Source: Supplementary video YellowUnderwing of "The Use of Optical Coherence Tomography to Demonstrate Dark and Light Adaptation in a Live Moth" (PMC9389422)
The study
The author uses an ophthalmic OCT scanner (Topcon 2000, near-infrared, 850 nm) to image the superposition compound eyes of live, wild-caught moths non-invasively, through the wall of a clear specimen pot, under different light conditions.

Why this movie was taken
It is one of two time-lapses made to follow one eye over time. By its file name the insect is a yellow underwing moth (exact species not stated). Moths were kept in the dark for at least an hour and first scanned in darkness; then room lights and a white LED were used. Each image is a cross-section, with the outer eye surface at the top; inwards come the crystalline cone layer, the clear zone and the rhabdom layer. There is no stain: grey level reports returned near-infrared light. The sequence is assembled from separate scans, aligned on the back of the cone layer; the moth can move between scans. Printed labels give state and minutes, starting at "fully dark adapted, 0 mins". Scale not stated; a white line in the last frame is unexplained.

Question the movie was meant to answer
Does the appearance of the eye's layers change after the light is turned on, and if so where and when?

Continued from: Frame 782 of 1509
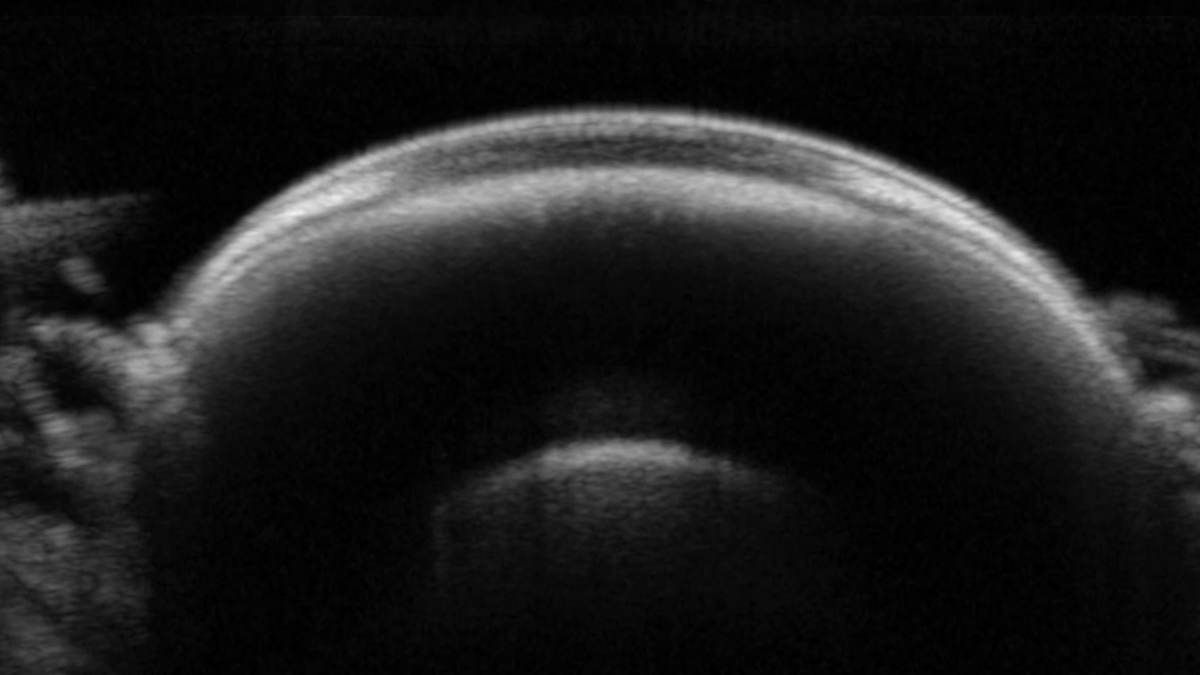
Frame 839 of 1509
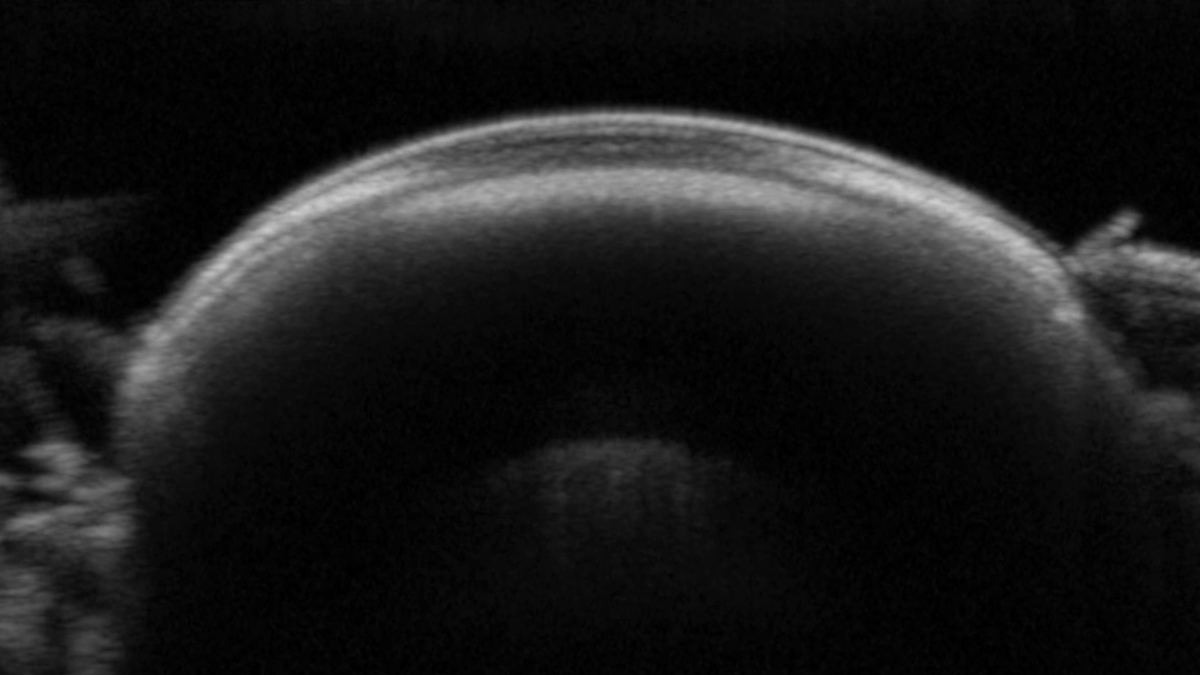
The retina now returns much less light, but the region behind the cones gives no matching sign of more screening. The 19-minute scan, held for most of the interval, has a narrow arc with the scatter beneath it confined to the centre, which supports the flank dimming I noted, and small clumps still dot its cone edge. In the next, unlabelled scan, now dominant, the band behind the cones is smooth, and the arc and the haze above it almost vanish. The thin arc still showing at the old depth is probably residue of the outgoing scan.

Pigment granules spreading between and below the cone tips could absorb or scatter the beam both ways. Yet the scatter there reaches no deeper than at 19 minutes, and the cornea and cone shell are somewhat dimmer too. The head scales show another tilt, so a different section or beam angle probably accounts for much of the sudden loss. The streaks beneath the arc may be light passing through less screened ommatidia, or through the part of the section best aligned with the beam.

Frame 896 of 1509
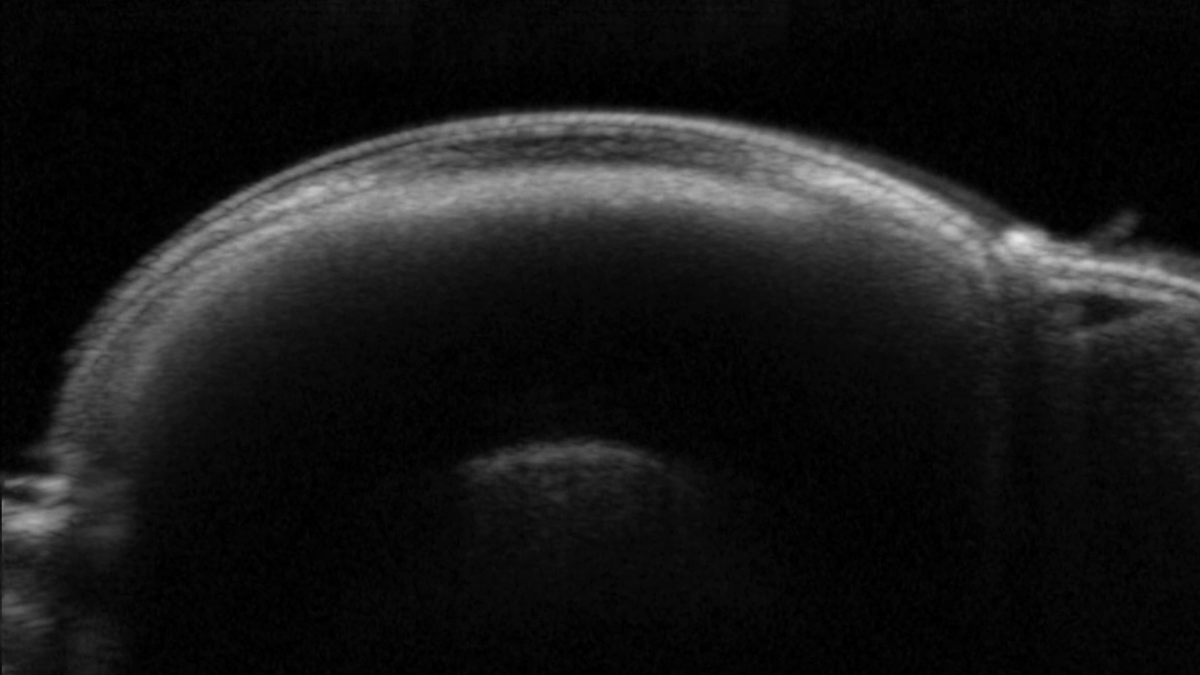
The retina is returning light again, so its visibility doesn't follow pigment steadily. Alone, the 20-minute scan has almost no arc, only a few short columns of scatter along the ommatidial axis. In the next, unlabelled scan, now dominant, a thin arc reappears at about the same depth, while the columns largely vanish. Pigment is unlikely to withdraw if the light stays on, and the head margin and eye flank have shifted clearly, so a new section or beam angle best explains the recovery.

More telling is what survives this shift: the band behind the cones stays smooth and fades gradually into the clear zone, and the arc is still narrow with faint scatter beneath it. Both fit pigment granules spread a short way inward, probably restricting oblique light while leaving axial paths open, but no pigment front crosses the clear zone.

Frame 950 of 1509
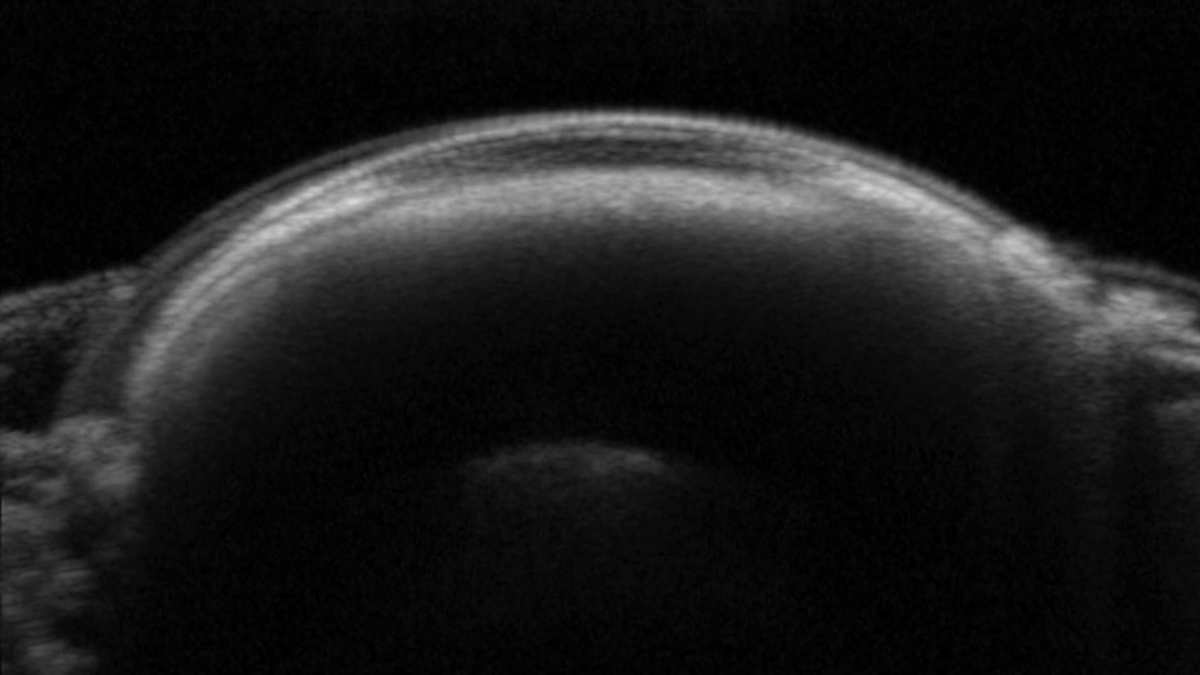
The eye's retinal return varies too much between scans to track pigment, but the scatter behind the cones is steady. The scan with the recovered retinal arc, now seen alone, is also labelled 20 minutes, like the one before it in which the arc was nearly absent. In other moths, light-driven closure of the superposition pupil takes about 15 minutes (PMC13086707), so such a swing within about a minute is better explained by a different section or beam angle.

In this scan the band behind the cones is grainy but free of large clumps, and its scatter fades inward over about a quarter of the distance to the arc, as far as in the other 20-minute scan. That agreement despite the shift makes it the better sign of pigment granules dispersed a short way down the pigment cells.

The next, unlabelled scan now dominates, and the arc and the scatter beneath it dim again without changing depth. Much of what remains may be residue of the outgoing scan. More screening could cause this, but the eye flank and head scales have moved substantially, so tilt could too. The doubled flank is two overlapping outlines, not thicker pigment.

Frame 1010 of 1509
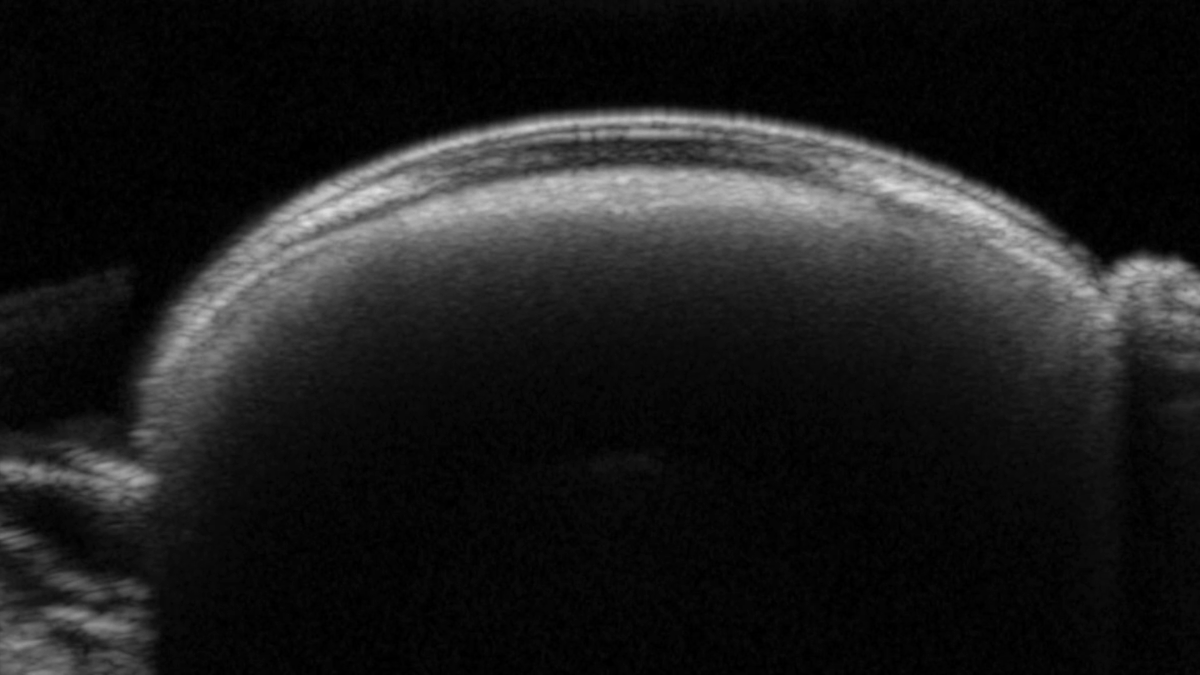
The eye now looks more like one whose screening pigment is spreading inward, because scatter rises behind the cones while the retinal return falls. Seen alone, the 22-minute scan keeps only a short central arc with faint flanks, so the wider arc in my last note was largely residue of the outgoing scan. The same scan returns over one and a half times as much light from just behind the cones as the 20-minute scans, and that scatter reaches about a third of the way to the arc.

In the next, unlabelled scan, now dominant, the grainy scatter behind the cones reaches still further into the clear zone across most of the eye's width. The barely visible arc may be only residue of the 22-minute scan. A simple loss of signal should dim both depths, and the cornea and cone shell remain bright. Pigment granules dispersing along the pigment cells would scatter more light near the cones and let less reach the retina and return.

There is still no sharp pigment front, and multiple scattering could lengthen this tail beyond the pigment itself. The head scales have shifted again, so a section or tilt effect remains possible until another scan repeats the pattern.

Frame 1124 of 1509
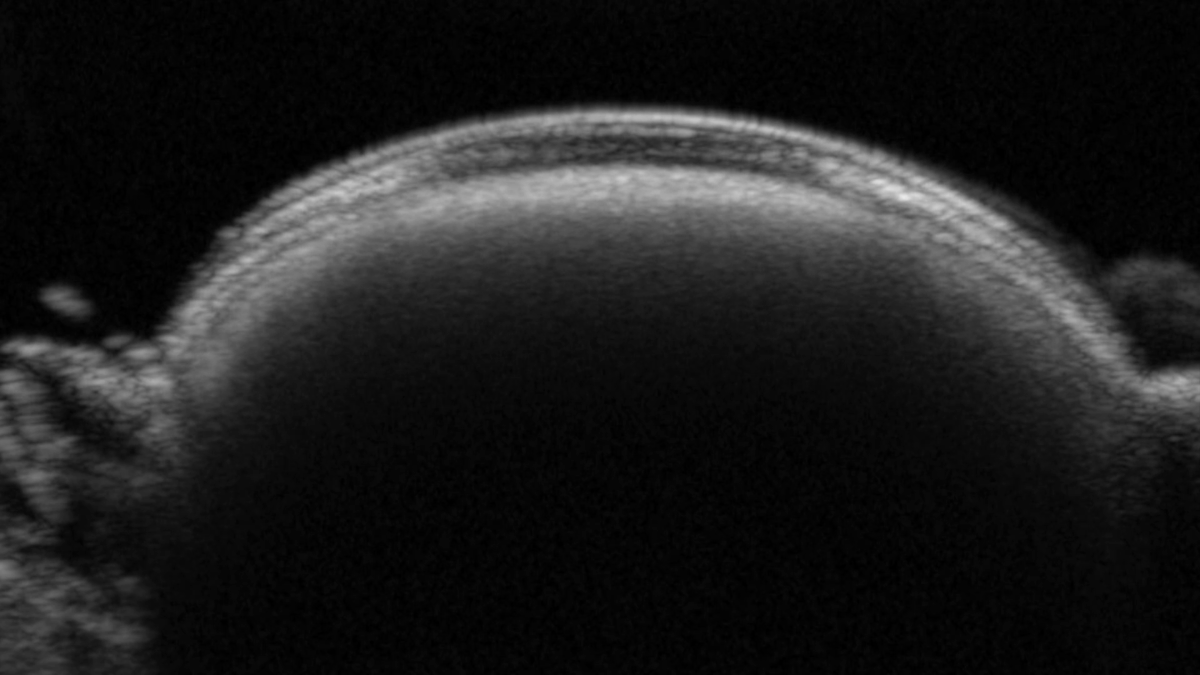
The eye has reached a state the label calls fully light adapted at 39 minutes, and screening pigment spread inward now looks the best explanation. Alone, this scan shows a thick scattering band behind the cones fading through the outer two-fifths of the clear zone, with no retinal arc at all. No scan shown falls between 22 and 39 minutes, so the change can't be timed within that gap.

The next, unlabelled scan, now dominant, repeats the pattern despite a large shift in the head scales, which makes a chance section or tilt less likely. In light-adapted eyes of another noctuid, granules disperse through the outer two-thirds of each ommatidium (PMC13086690), and screening pigment in moths partly blocks near-infrared light reflected from the tapetum (PMC13086707). Here the returned light shows that something behind the cones scatters the beam; absorption may add to hiding the retina. For the moth, the same granules would absorb visible light crossing between ommatidia, protecting the rhabdoms. There is still no sharp pigment front, and the scatter's tail may overstate how deep the pigment goes.

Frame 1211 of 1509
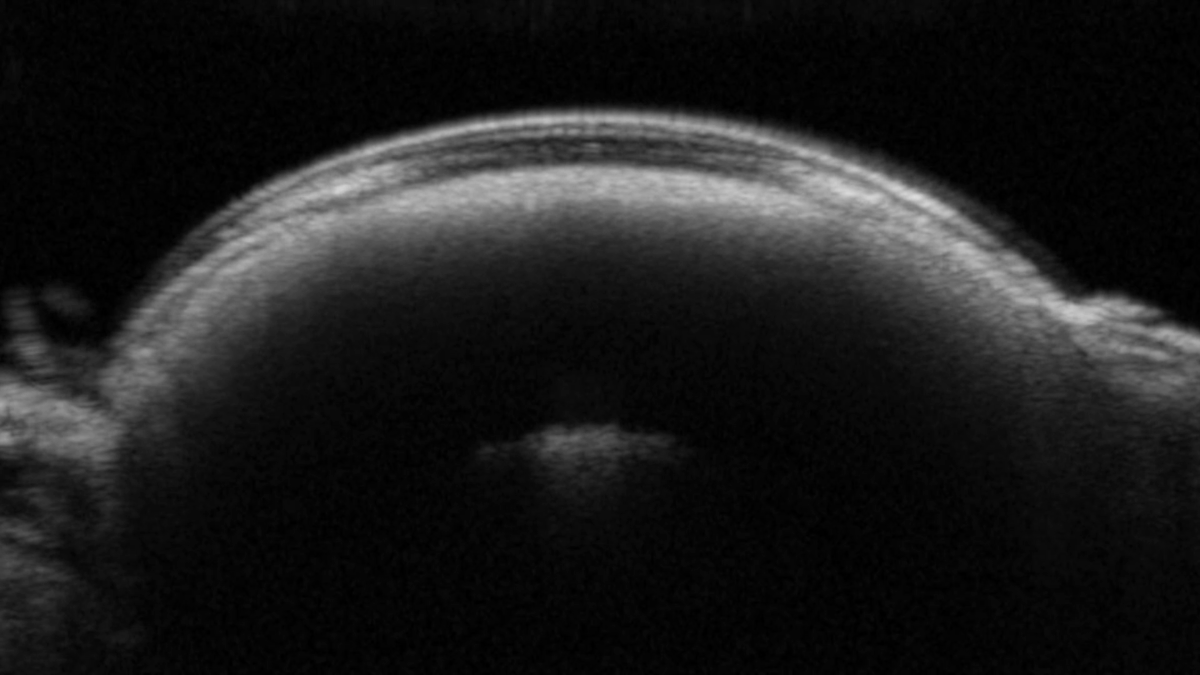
The eye has probably begun reopening its light path as it dark adapts. The scan I described last time as unlabelled now reads "beginning to dark adapt, 0 mins", so it marks the end of the light exposure and still has no retinal arc. In the next scan, now dominant but with its time not yet shown, a short arc returns centrally with faint scatter beneath it, while the tail of scatter behind the cones reaches less far into the clear zone.

This reverses the paired change seen near 22 minutes, and fits granules starting to withdraw toward the spaces between the cones. The arc can't be residue, because the outgoing scan lacks it. The band remains thick, so withdrawal is at most partial; the central path, where the beam runs along the ommatidia, may recover first. However, the head scales and eye flanks have shifted, and the arc varied between scans at 20 minutes, so tilt could contribute.

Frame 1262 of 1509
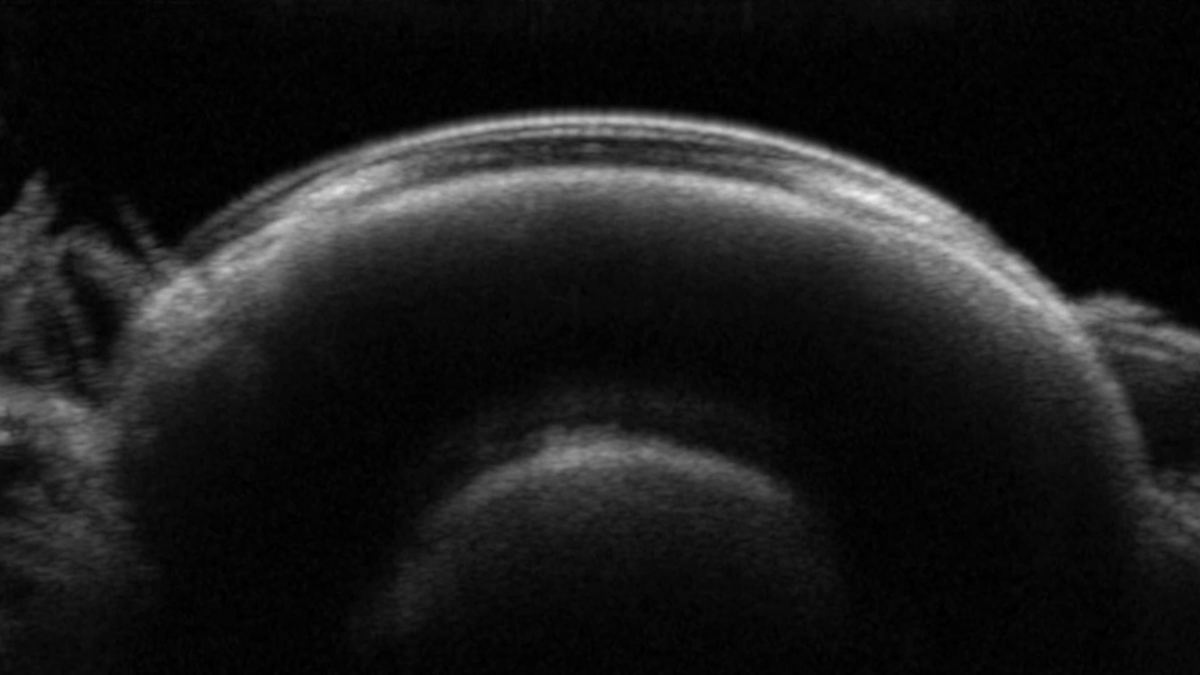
The eye's light path is reopening from the centre outward, as expected if screening pigment is withdrawing during dark adaptation. The scan with the short central arc is now labelled 24 minutes, presumably counted from the start of dark adaptation, so even that partial recovery could have taken up to 24 minutes.

The current image mixes that scan about equally with the next, unlabelled one. From the incoming scan, the retina returns light across a broad dome, with grainy scatter beneath it and a faint band above that may be the rhabdom layer reappearing. Meanwhile the scatter behind the cones thins and its inward tail shortens. Granules moving back between the cones would scatter less of the beam and unblock oblique paths last, the reverse of the flank-first dimming in light. For the moth, this would let many facets again pool light onto each rhabdom.

The brightest central patch is partly residue of the 24-minute scan, but the wide flanks are new. The head scales and eye margin have shifted, so tilt may exaggerate the recovery. The scatter still seen behind the cones may also belong to the outgoing scan, so it can't show whether withdrawal is complete.

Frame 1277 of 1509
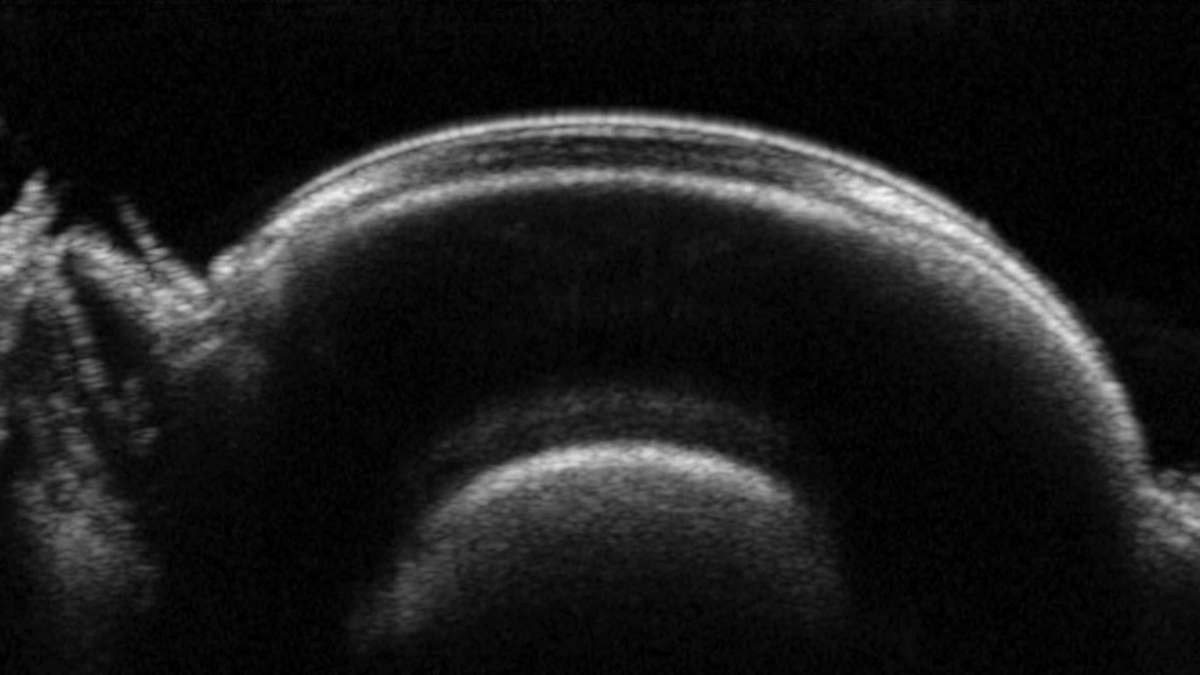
The eye now looks largely reopened, with screening pigment probably back among the cones. With the new, still unlabelled scan almost alone, the inner cone edge is thin and sharp again centrally, and the clear zone just behind it is as dark as in the first dark-adapted scan, although some haze remains along the flanks.

The retina recovers in the same scan: a smooth, broad arc returns strong light, and a grainy domed band stands above it, probably the rhabdom layer. Less scatter near the cones together with more light from the retina fits granules withdrawing from the path. A general gain in signal would have brightened both depths. Faint specks also return in the outer clear zone, as in the first dark-adapted scan, suggesting that the haze had masked them.

The smooth change is a blend, so it gives no speed, and the shifted head scales still allow some effect of tilt.

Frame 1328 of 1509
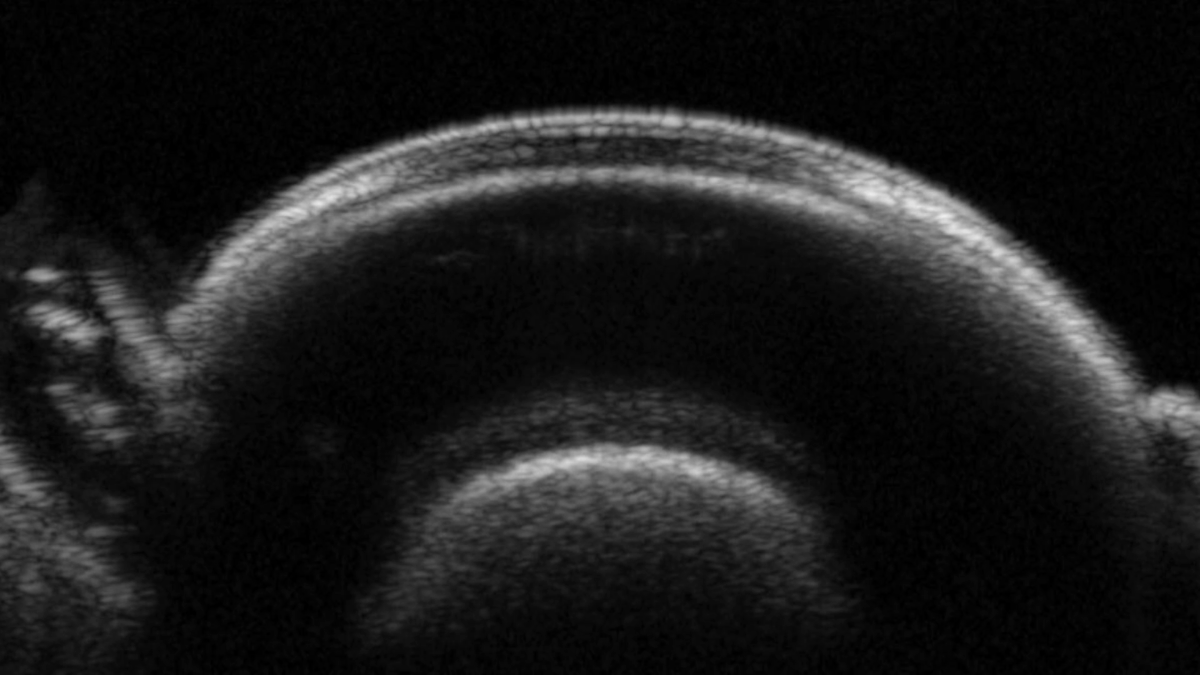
The eye's reopened state holds in a second dark-adapting scan, which strengthens the case that screening pigment has withdrawn among the cones. The scan with the recovered retina is now labelled 50 minutes, so most of the recovery falls between 24 and 50 minutes of dark adaptation, assuming the clock restarted at darkness. It can't be timed more finely, since that scan is simply held before the next one replaces it.

In the new, unlabelled scan, the head scales have shifted greatly, yet the inner cone edge stays thin centrally, the clear zone stays dark, and the retinal arc keeps its depth and breadth. The presumed rhabdom band above it is slightly wider and more even, consistent with oblique paths opening further, though tilt could contribute. A row of specks behind the cones is also clearer, supporting the idea that haze had masked it. Haze persists along the flanks, where pigment may linger or the beam simply crosses the cones obliquely.

